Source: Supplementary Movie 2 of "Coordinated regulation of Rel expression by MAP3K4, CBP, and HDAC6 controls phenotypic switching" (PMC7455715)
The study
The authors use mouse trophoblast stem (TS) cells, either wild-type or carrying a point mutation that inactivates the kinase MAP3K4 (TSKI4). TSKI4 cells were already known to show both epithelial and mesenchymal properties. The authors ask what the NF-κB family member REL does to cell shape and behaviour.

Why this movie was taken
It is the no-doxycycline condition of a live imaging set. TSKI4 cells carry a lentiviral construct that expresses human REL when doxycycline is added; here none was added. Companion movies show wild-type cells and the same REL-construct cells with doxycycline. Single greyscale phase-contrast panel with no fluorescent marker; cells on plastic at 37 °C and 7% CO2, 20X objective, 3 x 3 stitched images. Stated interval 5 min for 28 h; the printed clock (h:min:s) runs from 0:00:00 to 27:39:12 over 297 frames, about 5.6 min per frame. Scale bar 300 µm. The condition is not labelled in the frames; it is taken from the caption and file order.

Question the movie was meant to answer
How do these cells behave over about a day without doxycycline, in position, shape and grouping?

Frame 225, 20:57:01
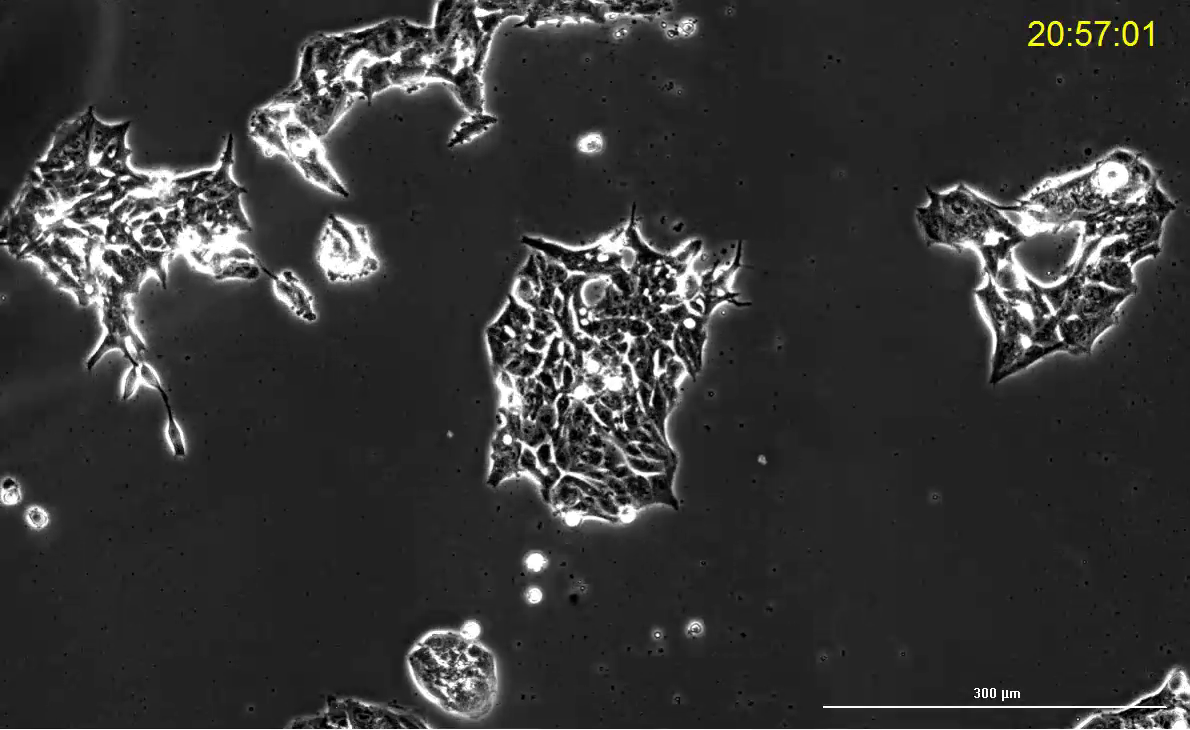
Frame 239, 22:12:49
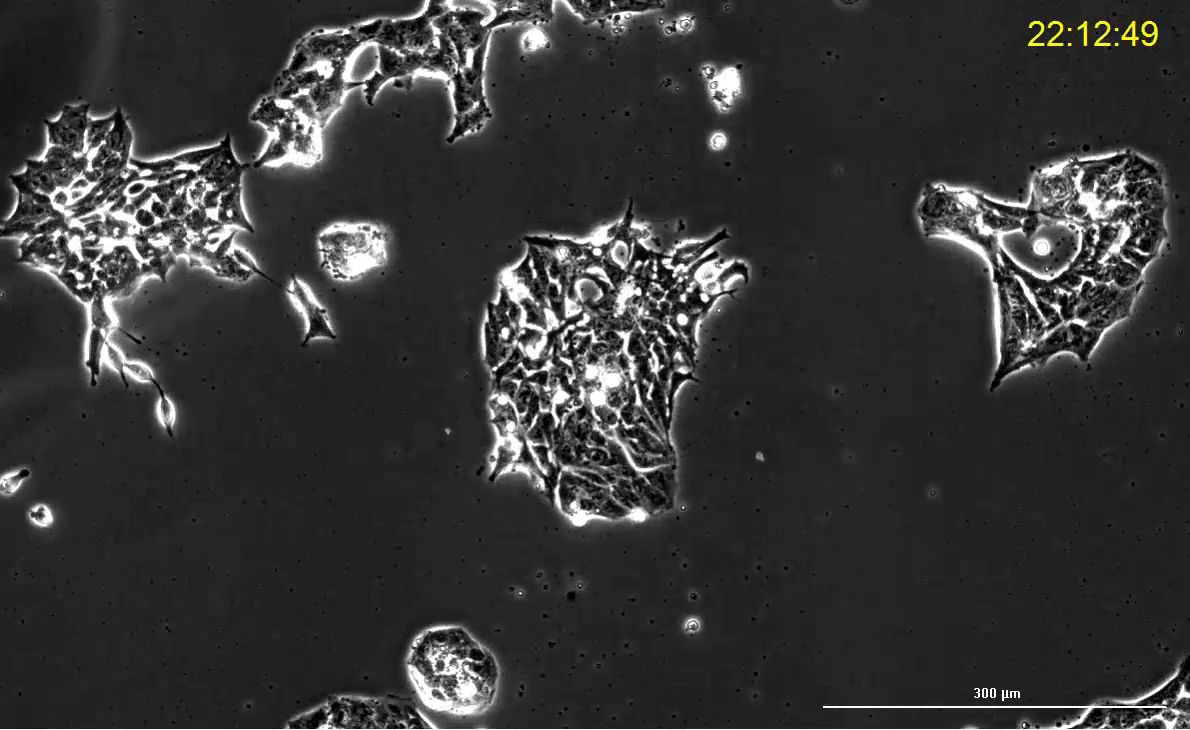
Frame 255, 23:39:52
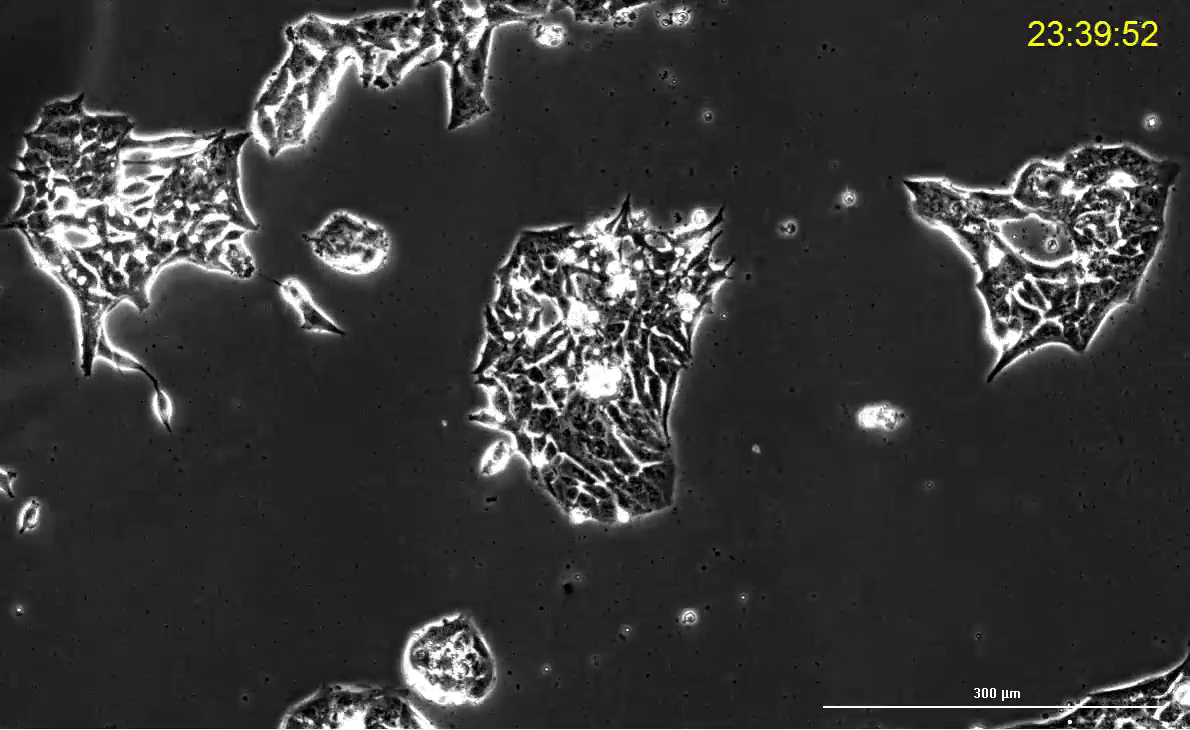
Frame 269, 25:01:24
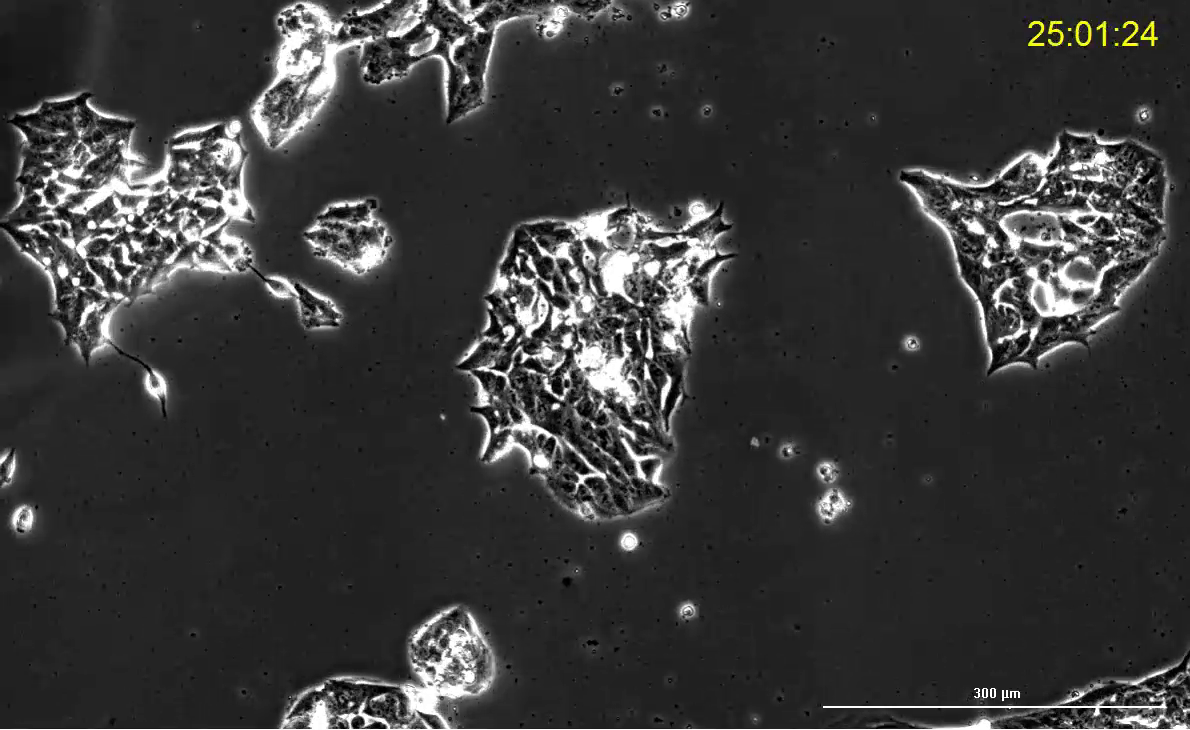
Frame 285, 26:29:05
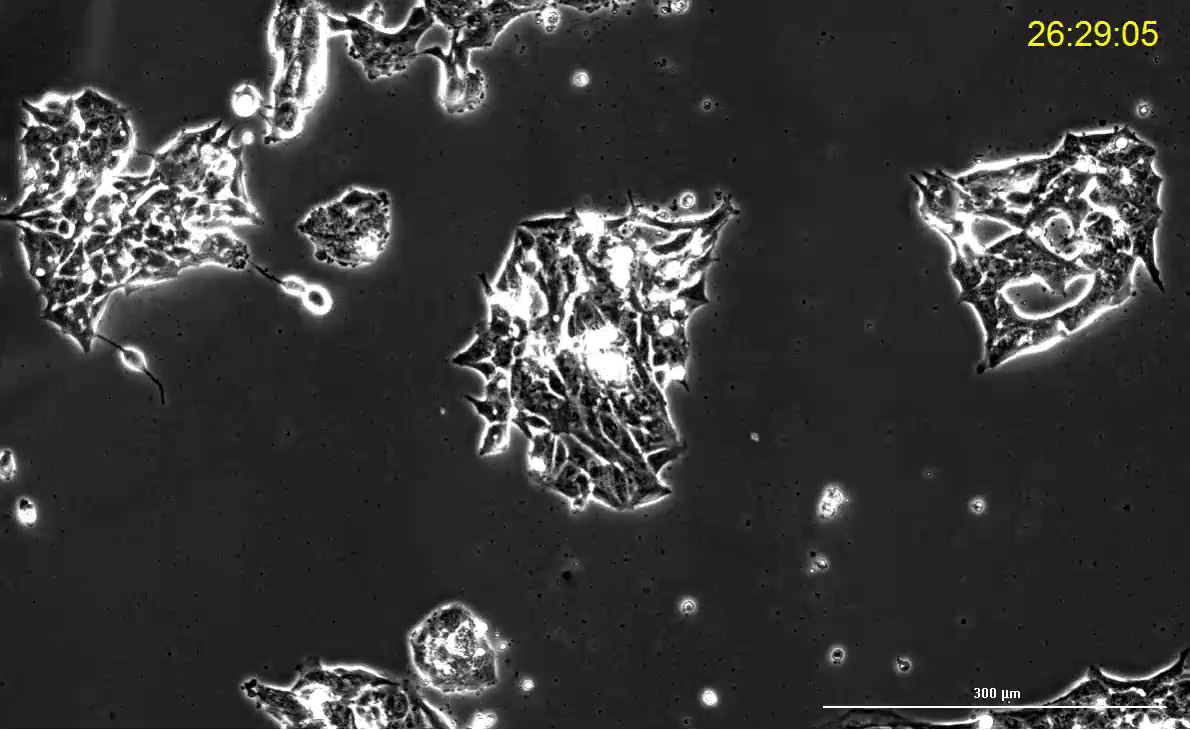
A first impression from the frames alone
Cell body slides along its own strand while its trailing tip stays put, like nucleokinesis. From about 25:01 to 27:39 the bright soma moves toward the colony along a pre-existing thin process while the tail behind it lengthens and its far end hardly moves relative to the colony. Frames 269, 285 and 297 show the process-soma-tail geometry. Simple elastic recoil should drag the tail along. Soma translocation between fixed ends is known in migrating neurons and some mesenchymal cells, but the notes treat this mainly as being drawn in. It would be an unexpected motility mode for a trophoblast stem cell, and the strand may be a sister-cell link rather than an ordinary leading process.

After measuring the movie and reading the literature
Cell body slides along strand; tail lags behind
In one spindle-shaped mouse trophoblast stem cell, the cell body moves about 38 µm towards its colony along a thin strand that was already there, while the tip of its tail moves only about 15 µm, most likely ordinary spindle-cell crawling with a sticky tail.

No test of mechanism is possible here: nucleus and cytoskeleton are unlabelled, nothing was inhibited, and the strand was not cut. What follows is movement, seen in one cell.

A spindle-shaped cell hangs below the left colony of MAP3K4-inactive trophoblast stem cells, joined to it by a thin dark strand. The first reader saw its body slide along that strand while the tail stayed behind. The geometry is there and survives drift correction against two specks on the dish.

Between frames 264-267 and 285-288, about two hours, the body advances 38 µm and the tail tip 15 µm, so the exposed tail grows from 15 to 38 µm. The tip lags but is not fixed. The slide along the strand is less clean than it looks: in the first half the colony edge withdrew 10 of the 18 µm that the body moved. Only from 273-276 to 279-282 does the body advance (11 µm) with the edge still, the strand shortening from 35 to 22 µm. The body keeps near the strand's earlier line rather than the straight chord. The tail stays bent until about frame 290, then straightens, which suggests adhesion and partial release.

Other events count against a dedicated mode. The same cell had jumped 20 µm at about frames 235-240 with its tip following, and an earlier sister pair rejoined with its outer tips moving too. By eye, the strand arose as the cell parted from a probable sister at about frames 217-222; continuity of cytoplasm is not visible.

Tail lag alone is not special. In the RELB movie one measured crawling cell moves its body about 47 µm in eight frames while its tail tip stays put, and the tail then shortens. The strand geometry was found in none of the three other movies; wild-type and doxycycline views offered no suitable cells.

The paper's text and Fig. 3 report only higher or lower motility and no tracks; Fig. 4 was not opened as an image. The nearest paper I opened, on cultured Schwann cells, describes the nucleus travelling along a long process with the rear retracting (PMC3522601). What remains new is the cell type and the tether, in one cell.

My verdict: most likely ordinary spindle migration with delayed tail release (65%). Tension from the colony on a glued tail is a serious rival (25%), and the first reader's reason for dismissing recoil does not hold. Nucleokinesis is unshown. A nuclear label with cutting of the strand would decide.

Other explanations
1. Drawing-in by tension from the colony or a contractile strand, with the tail glued to the dish: about 25% as main cause. For: the colony edge withdrew 10.1 of the 17.8 µm early on; a glued tail would stretch, so the first reader's argument that recoil must drag the tail along fails. Against: the soma continues for 11 µm with the edge still (frames 273-282) and lies 5-7 px off the chord, which disfavours only a free, taut strand. 
2. True nucleokinesis-like translocation between anchored ends: about 10%. For: geometry. Against: the tip is not fixed (15 µm), the tip followed in the earlier jump, nothing internal is labelled, one cell. 
3. Cytoplasmic bridge between unseparated sisters: could coexist with any of these; the lineage fits by eye, continuity is not shown. 
4. Drift or stitching: excluded by two dish specks. Near-repeated frames (about 225-226, 252-253 and 278-279) do not affect displacement.

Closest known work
Nearest opened: PMC3522601 (passages), cultured Schwann cells. Same: a bipolar cell sends out a long process, the nucleus moves along it by over 100 µm and the back part retracts. Different: glia with an active free leading front, shown to need F-actin and myosin II. What is left as new: only the cell type and the tether to a colony or probable sister, in one cell. 
Abstracts only, not opened: PMC7490296 (neurons alternate process extension and cell-body translocation); PMC5498622 (olfactory ensheathing cells, polarised myosin II); PMC10881163 (fibroblasts retract a narrow trailing edge irregularly and abruptly); PMC10325982 (EMT in mouse trophoblast stem cells, movement not mentioned in the opening shown). Searches on trophoblast tails, sister bridges and trophoblast nucleokinesis gave no matching report; a limited open-access title and abstract search.

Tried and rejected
Automatic search for background specks found none, so two were chosen by eye and tracked. Lowest-dark-pixel tip detection jumped to debris in some frames; a trailing-edge search on the path kymograph was used instead. A second strand cell at the right of the same colony (frames 264-283) overlaps another cell and was not counted. The early sister pair (frames 112-154) draws together along its link, but its outer tips also move or retract, so it speaks against a regular fixed-tail mode. Scale bars could not be measured automatically. One Movie 4 tail moved as well as thinned and was left as a fragment; not quantified.

